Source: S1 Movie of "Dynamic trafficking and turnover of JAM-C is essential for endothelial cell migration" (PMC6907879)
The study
The authors use cultured human umbilical vein endothelial cells (HUVECs), tagged and mutated versions of JAM-C, light and electron microscopy and proximity labelling to study where JAM-C, a cell-cell adhesion receptor, is located and how it is handled by the cell.

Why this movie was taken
It is part of the basic description of wild-type JAM-C in live cells, to complement fixed-cell staining. HUVECs were nucleofected with wild-type mouse JAM-C carrying GFP in its extracellular part, close to the membrane (JAM-C–GFPout). Green is the only channel and reports the tagged receptor; expression can differ between cells. No drug or stimulus is mentioned for this movie. Each frame is a maximum intensity projection of a spinning-disk confocal z-stack (100× oil lens; 9–14 planes, 0.4–0.5 µm steps), taken about every 5 s. The red clock reads hours:minutes:seconds and runs from 0 to about 9 min 20 s. Single panel, 512 × 512 pixels; no scale bar in the frames.

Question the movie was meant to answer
Where is JAM-C in living endothelial cells, and does its distribution change over several minutes, and how?

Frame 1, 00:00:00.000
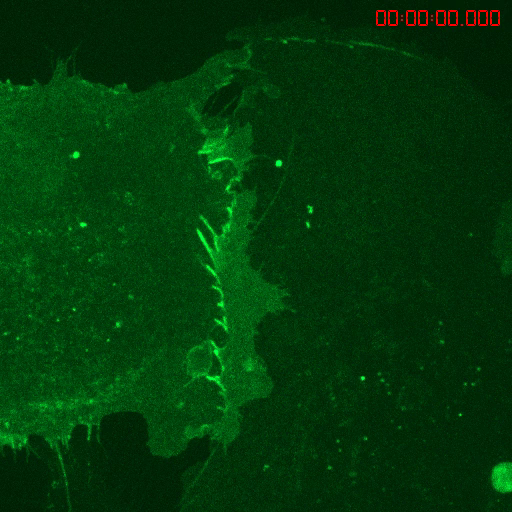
Two neighbouring HUVECs, both apparently expressing JAM-C–GFPout, meet along a contact that runs between two cell-free gaps. JAM-C is a single-pass immunoglobulin-family receptor. From other work, its extracellular domains bind JAM-B or JAM-C on the opposing cell, while its cytoplasmic tail binds PDZ scaffolds such as ZO-1 and PAR-3 [PMC12350915]. Its level at a junction depends on the balance of delivery, lateral diffusion, trapping by adhesion, and endocytosis followed by recycling or degradation. Filming every 5 s can show whether this pool is static or moving.

At the start, JAM-C is in three places. It is concentrated at the contact, in a broken line with oblique spikes pointing into the left cell, a pattern that in other endothelial junctions goes with actin tension or remodelling. It is spread thinly over the plasma membrane, including the fine protrusions or retraction fibres at the free edges. It is also in scattered puncta in both cells, probably endosomes or secretory carriers, though one frame cannot tell which. The left cell carries more receptor than the right. Beside the junction, a ragged-edged sheet is at least as bright as the two cells' signals added together, probably because the cells overlap there and their closely stacked membranes fall within one optical section. A ring-like membrane structure abuts the lower junction, perhaps a ruffle or large vacuole.

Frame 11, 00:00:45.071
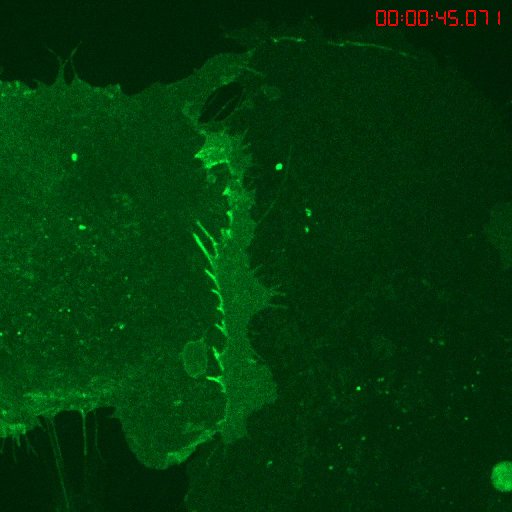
The left cell is remodelling its edges within seconds, while the JAM-C-rich junction largely holds its pattern. Beside the lower end of the contact, its lamella spreads steadily into the gap, probably driven by Arp2/3-dependent actin assembly. By about 35–45 s a JAM-C-bright ridge forms along its margin, probably a ruffle whose folded membrane packs more receptor into each optical section, rather than newly delivered receptor. The neighbouring free edge draws back, leaving longer retraction fibres that still carry JAM-C.

The overlap sheet also changes its outline: its central bulge withdraws to leave thin spikes, while its lower lobe advances slightly. This supports a thin, motile lamella, probably the left cell's.

The junctional spikes persist with small shifts, suggesting that adhesion or actin anchorage stabilises the array, although individual receptors could still exchange. The ring-like structure separates from the junction within about 20–30 s without visibly taking the spikes with it. Large puncta barely move; many small ones change position, consistent with mobile vesicles.

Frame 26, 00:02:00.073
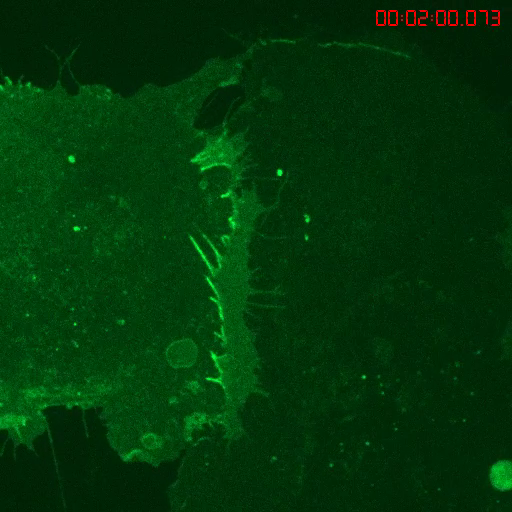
The left cell's lower lamella goes through a full ruffling cycle. Its JAM-C-bright margin sharpens by about 55 s, then folds back as the edge withdraws, crumples into a compact patch by about 1:35, and spreads again by 2:00. A small ring now lies just behind the new margin, probably a macropinosome forming as the ruffle closes. If so, JAM-C is being carried in passively with bulk membrane, though a curled ruffle could look the same.

The older ring near the junction rounds up and moves further into the cell, which favours a large vacuole, perhaps also a macropinosome, over a ruffle.

The overlap sheet loses its central bulge and lower lobe, leaving JAM-C-bearing retraction fibres, so the lobe's earlier advance was transient. The lower junctional spikes stay recognisable throughout, while the longest pair shifts and the contact above bows around a widening gap. Junctional JAM-C therefore outlasts nearby membrane turnover but is remodelled locally, probably by actomyosin tension.

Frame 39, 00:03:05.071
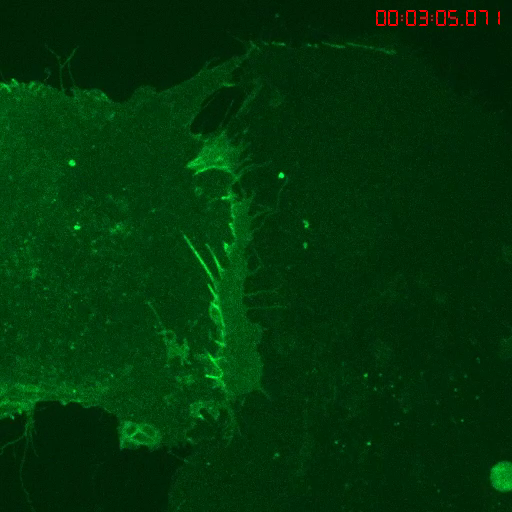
The left cell's large vacuole is collapsing and tubulating, which strengthens the macropinosome reading. From about 2:10 the smooth sphere buckles and sprouts JAM-C-bearing tubules. By 2:55 it is a small, branched remnant with one long, thin tubule reaching into the cell. In other cells, macropinosomes shrink as fluid leaves and tubules, often sorting-nexin-coated, retrieve membrane. Here JAM-C probably travels with that membrane, although its destination is unseen. The GFP tag would face the lumen, so its persistent signal argues against strong acidification.

The lower lamella ruffles again: its JAM-C-bright ridge sharpens by 2:10–2:20, then folds back into closed-looking loops as the edge withdraws. The loops remain at the margin, so uptake there is unproven. The neighbouring lobe also retracts, leaving branched fibres.

Most junctional spikes persist, but the longest pair spreads apart and a small loop opens mid-contact by 3:05. The overlap sheet thins above and bulges below, again showing local remodelling.

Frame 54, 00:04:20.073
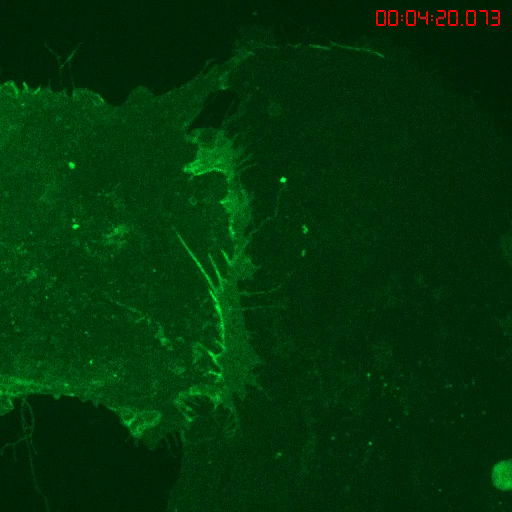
The JAM-C-rich contact throws off two brief membrane protrusions, one on each side, then returns to its underlying pattern. On the left cell's side, by 3:15 a JAM-C-bearing ridge sweeps from the lower spikes toward the collapsing vacuole. It arches at 3:30, draws back into a loop beside the junction by 3:45, and shrinks to a faint patch by 4:20, probably as an actin-driven ruffle. The ridge briefly meets the vacuole remnant in projection, so membrane exchange between them is possible but unproven. On the other side, a small lobe of the overlap sheet spreads over the neighbour from the base of the longest spikes at about 3:30–3:50, then withdraws to points. It resembles the short-lived lamellipodia that rebuild other endothelial junctions [PMC5738342]. The lower spikes persist.

Higher up, the mid-contact loop closes and the broken segment becomes a smoother, nearly continuous line running into the longest spike, probably as tension straightens the contact and JAM-C moves with it.

The vacuole remnant thins into a tubule and small fragments, fitting continued tubulation and membrane retrieval. The lower lamella spreads past its earlier loops, leaving them behind the new edge, which makes uptake more plausible. The overlap sheet's lower bulge withdraws to spikes.

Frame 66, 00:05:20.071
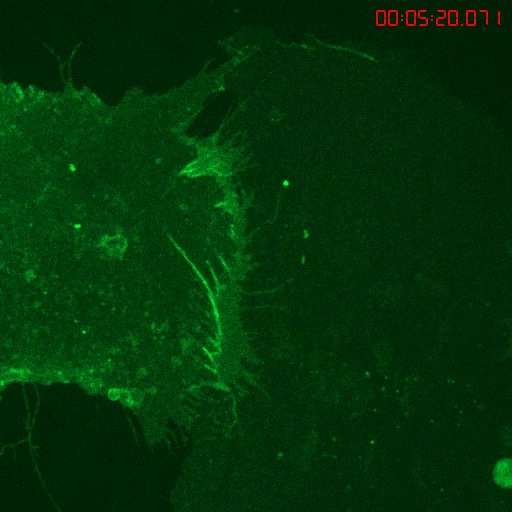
The left cell is dismantling one endocytic-looking compartment while others take shape. The remnant of the collapsed vacuole breaks up: its JAM-C-bearing tubule separates from the body by about 4:30, shortens into a small mobile piece, and is lost among scattered puncta by 5:20. This fits tubule scission and membrane retrieval, though recycling back to the junction is not shown.

At the lower margin, the folded loops last until about 5:10, then tighten into small round rings as the edge withdraws and leaves fibres. Rounding favours sealed macropinosomes over open ruffles. Deeper in the cell, a diffuse JAM-C patch opens into a ragged ring by about 5:00, perhaps a dorsal ruffle forming a cup or another macropinosome.

The junctional spikes persist through this turnover, shifting slightly toward the left cell. The upper overlap sheet is drawn into a point with streaks and fibres as the adjacent gap slants, probably under actomyosin tension.

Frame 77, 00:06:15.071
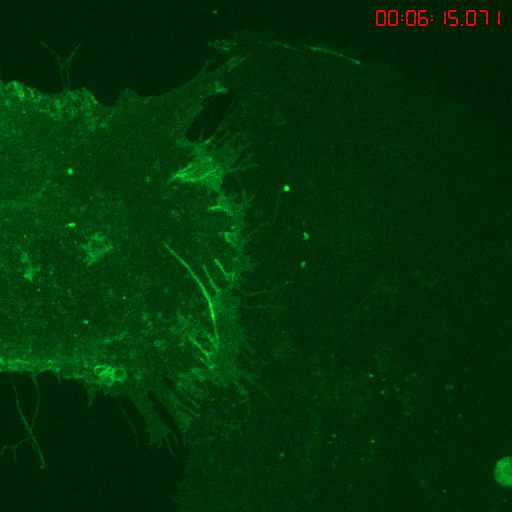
The left cell is probably internalising the rings at its lower margin. By about 5:55 they resolve into a tight cluster of three or so JAM-C-lined vesicles. By 6:15 the cluster, still packed and distinguishable, lies about twice as far behind the free edge as at 5:20, with lamella beyond it. It has moved inward further than the edge has withdrawn, which strengthens the sealed-macropinosome reading, though rearward membrane flow could also carry surface folds inward.

The ragged ring deeper in the cell never rounds up. It collapses by 5:40, becomes branched folds by 5:55, then a diffuse patch, which now favours a dorsal ruffle that folded without clear uptake. Similar JAM-C-bearing folds spread back from the upper free edge.

The left cell also appears to be pulling on the contact, probably through actomyosin. The spikes shift further toward its body, the lower ones splaying, while the overlap sheet moves with them and trails fibres over the neighbour. Below, the lamella splits into strips separated by slits. Junctional JAM-C moves with this rearrangement yet stays concentrated there.

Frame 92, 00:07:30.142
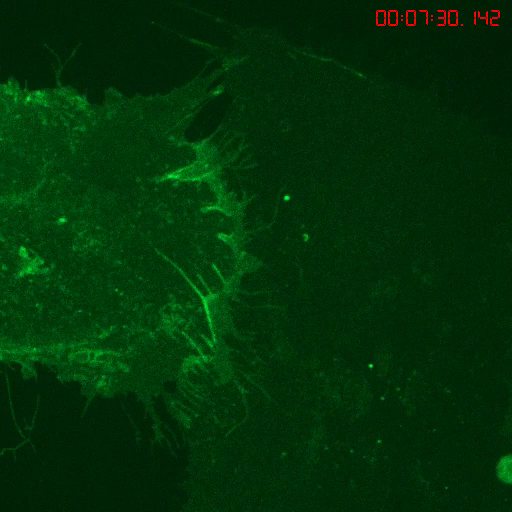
The left cell's marginal rings move further in but change shape on the way. From about 6:25 the compact cluster loosens into a row of adjoining JAM-C-lined loops, clearest at 6:55–7:05. By 7:30 the row is flatter but still distinct, and it lies well behind an edge that has held its place. Inward movement fits macropinosomes losing fluid; loosening also fits ruffle folds carried rearward while still open to the surface, so uptake is unproven. Fresh lamella meanwhile spreads beyond the loops and fills most of the slits, while the lowest strip thins to retraction fibres.

Beside the lower spikes, a mottled JAM-C-bearing meshwork builds up, strongest at about 7:00–7:25. It could be small dorsal folds or crowded tubules and vesicles near the junction. Deeper in the cell, the diffuse folded patch disperses without visible vesicles, while another to its left condenses into a branched, JAM-C-rich structure, probably a dorsal ruffle.

At the junction, the upper overlap sheet narrows to a spike lengthening into the left cell, and the longest spike thins and kinks at its base, fitting continued actomyosin pull. A small lobe pushes over the neighbour mid-contact. The neighbour's upper edge also withdraws, leaving JAM-C-bearing fibres. Junctional JAM-C is thus reshaped, not lost.

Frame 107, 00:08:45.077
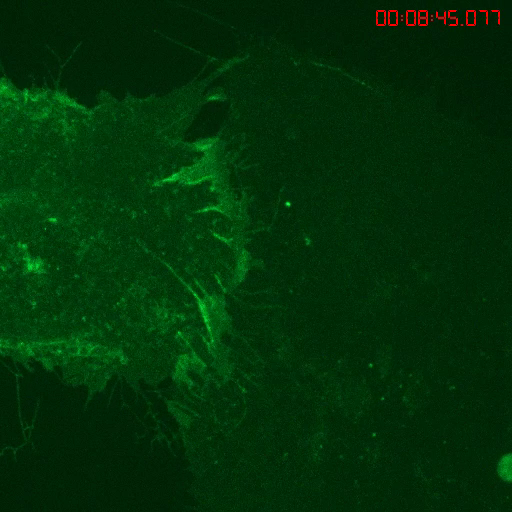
The left cell keeps drawing the JAM-C-rich contact toward itself. The longest spike lengthens inward while its tip thins and fades, and a denser JAM-C patch fills its base, fitting receptor anchored to a contracting actin network. In the middle of the contact, the short spikes stretch into thin, curved lines. The lobe over the neighbour peaks at about 7:55–8:05, then withdraws, leaving a smoother JAM-C-rich band. Near the upper gap, fibres over the neighbour shorten and the gap's lower rim sharpens.

The marginal loops stay distinguishable as a row through 8:45 and creep a little further from the free edge. None visibly detaches or sprouts tubules as the large vacuole did, so they could be stalled macropinosomes or lasting surface folds. Parts of the lamella beyond them retract, leaving branched JAM-C-bearing fibres.

Deeper in the cell, the branched ruffle-like structure crumples into a compact clump without forming a clear ring, so uptake there is unproven. The mottled meshwork beside the lower spikes loosens. The neighbour's border along the lower gap also draws back, and its larger puncta creep together away from the upper gap by no more than about their own width.

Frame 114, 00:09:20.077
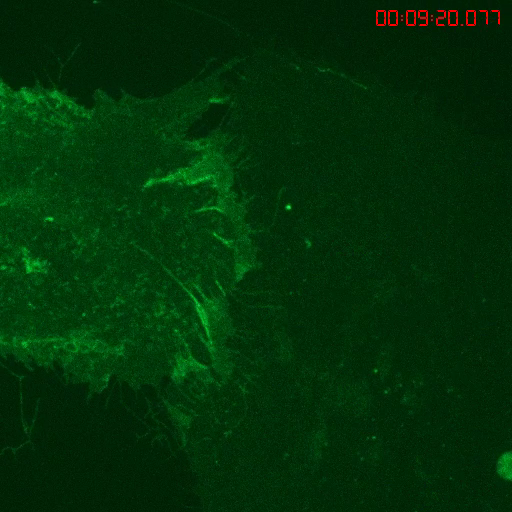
The left cell is still drawing the contact toward itself. The uppermost junctional spike reaches further into its body, while the adjoining sheet fills in and the gap above loses about a quarter of its area, along with its sharp JAM-C-bright lower rim. This fits continued actomyosin pull plus local membrane spreading. Below, the contact line keeps shifting at about its earlier pace, but the longest spike's tip and the short mid-contact spikes barely change, so traction appears uneven along the contact. At its lower end, a slit widens beside the spikes as the neighbouring JAM-C-rich patch reshapes; its signal falls only to the neighbour's level, so the neighbour still lies there and no cell-free hole has opened.

Two or three marginal loops remain distinguishable at 9:20, well behind the free edge. Whether they are surface folds or stalled macropinosomes stays unresolved. The deeper clump also persists without visible uptake.

Over nine minutes, JAM-C stays concentrated at a continually reshaped contact that shifts toward the left cell by about the width of the overlap strip, while surface folds and some endocytic-looking membrane carry it elsewhere. This movie cannot show how fast individual receptors exchange at the junction; photobleaching recovery or surface labelling would test that.

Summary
JAM-C on touching endothelial cells is probably held at the contact by adhesion and scaffold binding, while actin reshapes the membrane around it. At 0:00, two HUVECs share a broken JAM-C-rich line with spikes pointing into the left cell, beside a sheet where the cells probably overlap. JAM-C also coats the plasma membrane and fibres at free edges, and marks scattered puncta. The overlap sheet loses its lobes by 2:00; its lower part then persists as a strip that moves with the contact, while its upper part is drawn into a spike by 7:30. Small lobes push over the neighbour and withdraw (3:30 to 4:20, and again by 8:45). A large JAM-C-lined vacuole rounds up by 2:00, tubulates from 2:10 and fragments by 5:20, as macropinosomes do in other cells. Marginal ruffles fold into rings by 5:20, which move inward behind the edge, loosen into a row of loops and persist to 9:20; their uptake is unproven. Meanwhile the contact shifts toward the left cell by about the width of the overlap strip, and its upper spikes lengthen inward, probably under actomyosin tension. Junctional enrichment persists throughout.

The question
JAM-C is most concentrated at the cell-cell contact, with additional receptor over the plasma membrane, in ruffles and fibres, and in vesicle-like puncta (0:00). Its distribution does change: the junctional line bends, joins and extends into longer spikes (0:00, 2:00, 5:20, 9:20), while small puncta move and a JAM-C-lined vacuole breaks up (2:00 to 5:20). The movie answers clearly where the visible pools are and that the contact is remodelled within minutes. It answers only partly how: receptor leaving, entering or recycling to the junction is not resolved, and a lasting line could hide rapid exchange. Visible puncta may also under-report the internal pool: in the study's bafilomycin movie of the same construct, bright puncta roughly double over 49 minutes, consistent with acidic, degradative compartments normally hiding tagged receptor, though that movie has no untreated partner. Overexpression and bleaching also limit comparisons of pool size.

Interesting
1. JAM-C lines a vacuole that collapses through tubules (2:00 to 5:20). Bulk uptake could remove receptor and tubules return it; in immune cells, shrinking macropinosomes recycle membrane proteins this way [PMC9630563]. I am fairly confident about tubulation, less so about macropinocytic origin. Test with fluid-phase dextran, surface-labelled JAM-C, SNX markers and EIPA.

2. The spikes point into one cell and lengthen unevenly, suggesting locally asymmetric pulling on JAM-C-rich junctions. In HUVECs, adherens junctions under unbalanced actomyosin pull move toward the pulling cell [PMC4947187], as this contact does. The shape change is clear; the force is inferred, and the neighbour's withdrawal from its own free edges late in the movie shows that both cells are moving. Test by imaging F-actin, VE-cadherin and vinculin, with laser cuts or blebbistatin, and with differently tagged JAM-C in each cell to learn which one owns the spikes.

3. JAM-C concentrates along one border of the overlap sheet rather than across it, where signal is only modestly above the two cells added together, so overlap alone may not trap receptor. The sheet resembles junction-associated lamellipodia in other endothelial work; in zebrafish, ZO-1 at first stays at the junction behind such a lamellipodium while VE-cadherin spreads into it [PMC6119192]. Similar bright strips and spikes occur at several contacts in the study's scratch-wound movie. Confidence is moderate, because projection hides membrane spacing. Test with VE-cadherin and Arp2/3 imaging, Arp2/3 inhibition, correlative electron microscopy, and photobleaching of line versus sheet.

